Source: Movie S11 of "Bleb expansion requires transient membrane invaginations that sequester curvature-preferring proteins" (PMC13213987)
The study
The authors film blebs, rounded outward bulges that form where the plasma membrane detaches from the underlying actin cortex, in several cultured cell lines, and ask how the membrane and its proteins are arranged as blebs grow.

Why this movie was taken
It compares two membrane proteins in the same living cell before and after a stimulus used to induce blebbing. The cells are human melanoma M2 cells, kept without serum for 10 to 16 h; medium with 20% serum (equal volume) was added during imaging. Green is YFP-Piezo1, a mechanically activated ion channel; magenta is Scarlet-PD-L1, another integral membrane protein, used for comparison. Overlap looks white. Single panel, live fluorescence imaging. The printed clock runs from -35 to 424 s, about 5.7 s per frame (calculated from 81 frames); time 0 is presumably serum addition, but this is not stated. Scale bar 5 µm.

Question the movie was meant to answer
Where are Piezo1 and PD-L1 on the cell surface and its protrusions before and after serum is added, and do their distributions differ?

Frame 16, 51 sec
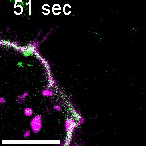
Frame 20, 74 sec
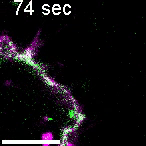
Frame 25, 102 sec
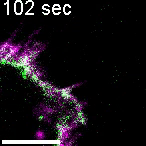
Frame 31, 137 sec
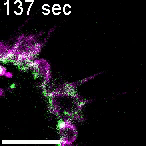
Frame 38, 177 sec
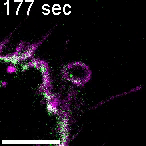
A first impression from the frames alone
A bleb-sized compartment walled by former cell margin keeps Piezo1, while the true bleb beside it does not. Seen: at 102 s the outer wall of this region is the ordinary margin, carrying both proteins. From about 108-120 s an inner boundary closes it off as a hollow ring, and the ring stays lined by both until it blurs. The lower bleb a micrometre or so away, at the same time and imaging depth, is mainly PD-L1. Inference: outward position and micrometre size alone do not set Piezo1 depletion; the membrane's history may. Old margin could keep its Piezo1 while newly detached or unfolded membrane starts without it. Alternatively the ring is an infolded pocket with opposite curvature, which Piezo1's dome would tolerate. It is an internal control the main account does not explain.

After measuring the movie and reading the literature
Old cell edge keeps Piezo1 beside a bleb
In one cell after serum, one bleb-sized ring, whose outer wall could be followed back to the old cell edge, kept a Piezo1/PD-L1 ratio more than twice that of the bleb just beneath it; whether that wall had ever come off the cell's inner skeleton, as a bleb's does, was not tested.

The tests this reading most needs cannot be run: there is no actin label, z-stack or lumen dye. What follows is one ring in one cell.

When serum makes M2 cells bleb, Piezo1 is said to be missing from everything that sticks out. At 108-148 s one bleb-sized ring seems to break this rule beside a bleb that obeys it. The contrast is real: on the ring's outer arc Piezo1/PD-L1 averages 0.76, on the lower bleb in the same frames 0.32. PD-L1 is alike on the two, so Piezo1 differs. All four blebs measured lie low (0.20-0.32 on average) and nearby margin at 0.72-1.08, so the ring resembles margin. Another wall finder narrows the gap, with single values of 0.52 and 0.51 nearly touching. Blurring up to 4 px does not change the ratios, and a hazy bleb stays at 0.20-0.27, so defocus alone is not the cause.

The outer wall traces back to the ordinary edge. It crept about 0.5 µm in 75 s with spikes attached, while a later bleb ballooned within one frame. The lower bleb's own speed could not be measured. The hollow did not visibly form by a boundary closing: a haze of both proteins cleared and returned. I favour a slow bulge of old, probably still cortex-attached margin cut by the focal plane, at about 50%. Two things speak against it: the outline is round and closed with a dark lumen, and the outer wall is no wider than the lower bleb's (5.9 versus 6.4 px), so tilt is not shown. A slow true bleb that kept its old Piezo1 remains at about 25%.

Seen: this old-margin wall kept Piezo1. Untested: why, and whether it had detached. If it had not, the ring is no control for a bleb. Published numbers suggest, by my inference, that micrometre curvature sorts Piezo1 weakly and that it moves slowly; another study finds a faster mobile class, which weakens this.

Neither of two other Piezo1 movies shows such a ring. Movie S10 has Piezo1-positive rings, but on two of two retracting blebs that were depleted first, as in Fig. 4C.

The paper plots only -35 and 280 s of this movie (Fig. S4J) and calls exclusion invariable. The ring is not in the passages I read. It is a modest single case of an expected kind.

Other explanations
1) Slow true bleb: old membrane lifted off the cortex and kept its Piezo1: about 25%. For: closed outline, dark lumen, in-focus wall width like the blebs, possible small fall in ratio. Against: about 0.5 µm in 75 s; spikes stay on the wall; no actin label to show detachment.
2) Retracting or recorticated bleb with returned Piezo1: about 10%. For: S10 and Fig. 4C show this; in S11 the big bleb's upper wall goes from 0.39 to 0.83 as it shrinks, though its outer arc only rises from 0.24 to 0.49. Against: no earlier expansion of this wall in the filmed plane, and the ring does not shrink.
3) Infolded extracellular pocket: about 8%. For: hollow lies behind the old margin. Against: no opening seen; the later cell margin is the inner wall. Lumen brightness cannot decide, as cytoplasm and medium are both near zero.
4) Overlap of two sheets or defocus giving a false difference: about 7%. Against: blur up to 4 px does not change any ratio; a genuinely hazy bleb stays at 0.20-0.27. Overlap with unseen margin above or below the ring is not excluded.
Bleaching, bleed-through or display scaling cannot explain a difference between two walls in the same frames.

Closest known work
Nearest: PMC13213987 (opened, the source). Same: Piezo1 depleted from expanding blebs, back on retraction. Left as new: one ring of old margin that was not seen depleted at any time.
PMC9719557 (opened, passages): Piezo1 depleted from filopodia and tethers, spontaneous curvature radius 83 nm, diffusion 0.0021 µm²/s. Differs: structures tens of nm in radius. My inference: micrometre curvature alone should sort Piezo1 only by a few percent and Piezo1 spreads about 0.7 µm in 60 s, so old margin keeping Piezo1 is expected.
PMC12820997 (opened, passages): mobile and immobile Piezo1, possible actin barriers; no blebs in the passages read. It finds faster movement for the mobile class than the value above, which weakens the slow-diffusion argument.
PMC7817837, PMC4632591, PMC9944300: search abstracts only; expanding versus retracting blebs, and inverse blebs; Piezo1 not mentioned.

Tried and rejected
Wall width as proof of tilt: withdrawn, ring 5.9 px versus lower bleb 6.4. Defocus as the cause of the ratio difference: rejected by blur test. Lumen brightness as cytoplasm-versus-medium test: uninformative. Inner-wall ratio as test of a bleb base: unstable, 0.42-1.03. Link between the ring and the bleb at 171 s: not accepted; it appears abruptly higher up with ratio 0.28 while haze stays at the ring's place. Automatic edge track of the 275-280 s bleb: failed, not used. Growth speed of the lower bleb: not measurable, its outer edge in the box stays near 78 px. Fading of the ring wall: seen by one measure, not the other, not claimed.

